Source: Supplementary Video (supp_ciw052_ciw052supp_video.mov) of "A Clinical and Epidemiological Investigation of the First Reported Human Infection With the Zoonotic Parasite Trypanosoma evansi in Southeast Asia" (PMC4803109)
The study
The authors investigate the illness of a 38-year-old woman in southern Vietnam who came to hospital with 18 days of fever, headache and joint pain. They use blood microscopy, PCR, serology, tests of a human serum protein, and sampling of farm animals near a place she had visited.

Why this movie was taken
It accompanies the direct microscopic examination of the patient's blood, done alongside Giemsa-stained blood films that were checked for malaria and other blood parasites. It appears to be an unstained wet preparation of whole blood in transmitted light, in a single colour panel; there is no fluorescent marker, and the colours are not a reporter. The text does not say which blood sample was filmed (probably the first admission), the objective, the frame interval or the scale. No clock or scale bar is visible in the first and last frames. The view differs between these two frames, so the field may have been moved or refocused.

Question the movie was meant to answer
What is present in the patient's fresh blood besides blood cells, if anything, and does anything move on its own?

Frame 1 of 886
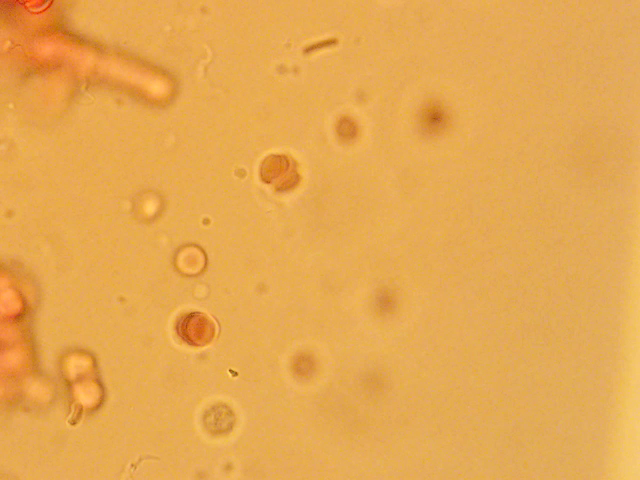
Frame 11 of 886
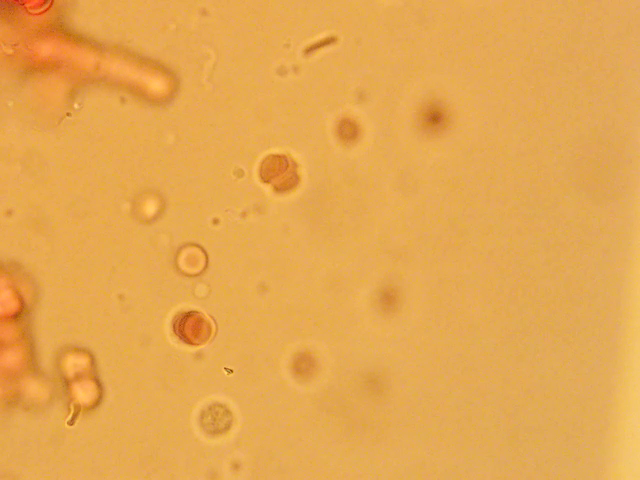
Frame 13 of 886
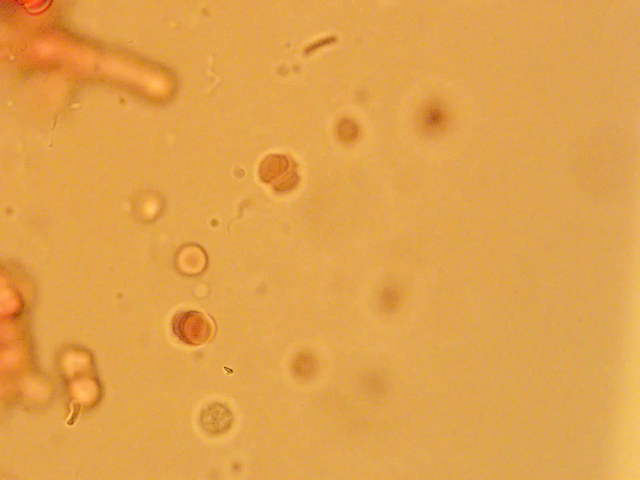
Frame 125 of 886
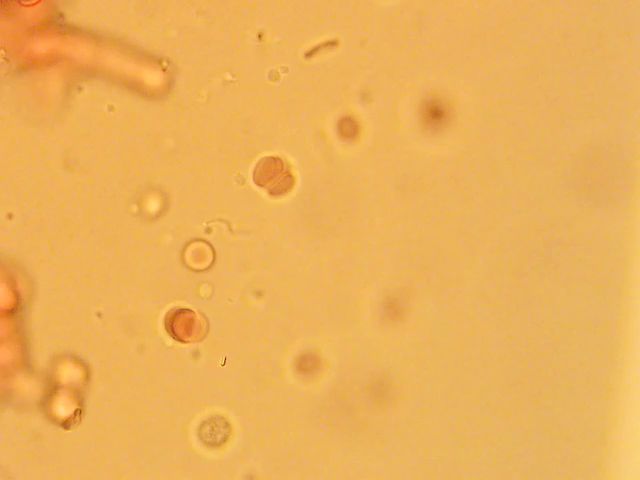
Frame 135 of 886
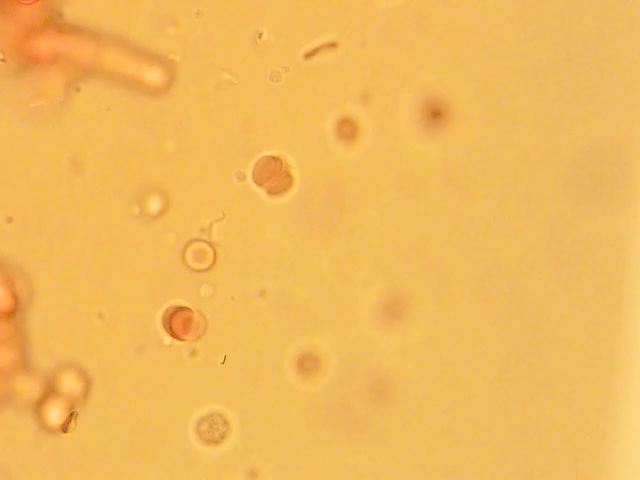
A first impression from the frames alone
Numerous self-propelled, trypanosome-like flagellates live in the plasma of a patient in Vietnam. Frames show several long, thin, wavy bodies at once. They change bends independently while adjacent red cells and leukocytes stay still, and they are still active in the last frame. Established knowledge: human African trypanosomiasis is not endemic to Vietnam, and human serum containing functional APOL1 normally lyses most animal trypanosomes. Inference: this is probably an animal trypanosome surviving in human plasma, from weak APOL1 defense, parasite resistance or another permissive factor. Seeing so many in direct blood also suggests substantial parasitaemia, although the mixed frame order prevents a count.

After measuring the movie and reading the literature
Living trypanosomes swim in a patient's blood
The wriggling threads in this Vietnamese woman's fresh blood are living trypanosomes, which the source paper itself identifies as the cattle parasite Trypanosoma evansi, so the finding is real but is the paper's own headline.

The first reader saw thin, wavy, self-moving bodies in the plasma and proposed an animal trypanosome living in human blood. Both hold, and both are what the paper was written to report. The movie alone cannot test species, survival mechanism, speed or parasite concentration.

What is seen: long bodies writhe in plasma in every field of this single film, up to the last frames. The deciding test asks whether they bend or merely drift. After allowing any shift up to 20 pixels between neighbouring frames, 170 of 234 thread patches still differed, against 12 of 356 patches on nearby blood cells; shifts showed little shared direction. These are repeated views, not 234 parasites. Traced threads are at least 1.3 to 1.7 red-cell diameters long. A detector finds about 6 to 10 elongated moving pieces per frame, debris included, and none in a clear strip.

Several results pull the other way. Sixty-four of 234 patches did not change detectably, mostly in the first and last fields; slow threads and static debris cannot be separated there. Small beads also move somewhat. One refractile cell tumbles while threads touch it, so the claim that neighbouring cells stay still is too broad; that threads push it is inference. Measured length falls short of the legend's 20-30 um. Groups of frames sit about 30 positions late and exposure jumps, exaggerating abruptness; whether this arose in filming or decoding is unknown.

The paper supplies identity: Trypanozoon form in stained films, positive T. evansi-specific PCR, negative T. lewisi PCR, strong serology and more than 50,000 parasites per microlitre. Its text reports motile parasites on direct microscopy, and its supplement labels the film 'Trypanosoma evansi in the blood of patient'. The remaining figure is a farm map.

On mechanism, the reader offered weak APOL1, parasite resistance or another permissive factor. The paper found wild-type alleles at the sites examined and a normal serum level, and discusses other host factors without deciding. Parasite resistance to serum remains untested there. An earlier review already lists human T. evansi infections, including a patient lacking functional APOL1, and cites reports of resistance to human plasma.

So the observation is sound and the interpretation right, but nothing is new beyond the source paper.

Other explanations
1. Fibrin or debris carried by flow: <1% as the general explanation. Against: shape change remains after the best rigid shift in 170/234 thread patches versus 12/356 cell patches, and shifts are not aligned. For: some detected pieces are certainly static debris. 2. Spirochaetes or other bacteria: <1%. Against: size relative to red cells, stained morphology, PCR, no significant culture growth. 3. Another trypanosome (T. lewisi, T. brucei, T. cruzi): about 1%. Against: RoTat1.2 and TE2249/50 PCR positive, Lew negative, no travel outside Vietnam; the movie cannot exclude it. 4. Artefact of displaced frames, focus or exposure: explains abrupt jumps, but not change confined to threads while cells match at 0.93-0.99 in the same frame pairs.

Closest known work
PMC4803109 (opened): the source; same patient, same film, same conclusion, plus species, APOL1 and animal source. Nothing is left as new. PMC3772015 (opened at passages): review of 19 earlier atypical human trypanosome infections, with five T. evansi rows, the Indian patient lacking functional APOL1, and cited reports that T. evansi can resist human plasma; same kind of infection, differing in that the Vietnamese patient has normal APOL1, which the source paper reports. PMC6357473 (search listing only, not opened): review of T. evansi distribution and hosts.

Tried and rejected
Re-sorting frames by scene similarity raised mean neighbour correlation (0.82 to 0.91 at 1-175; 0.89 to 0.93 at 713-885) and revealed the roughly 30-frame offset, but no single shift rule restored the order well, so no speed is given. Automated counts were not turned into parasites/uL. Skeleton lengths (median 41-44 px) mix fragments and merged threads; traced threads were used instead, and one of those traces cuts across a bend. The motion map also lights up cell rims from drift and refocus, so 'no common flow' now rests on the shift test. Small beads were dropped as still controls.

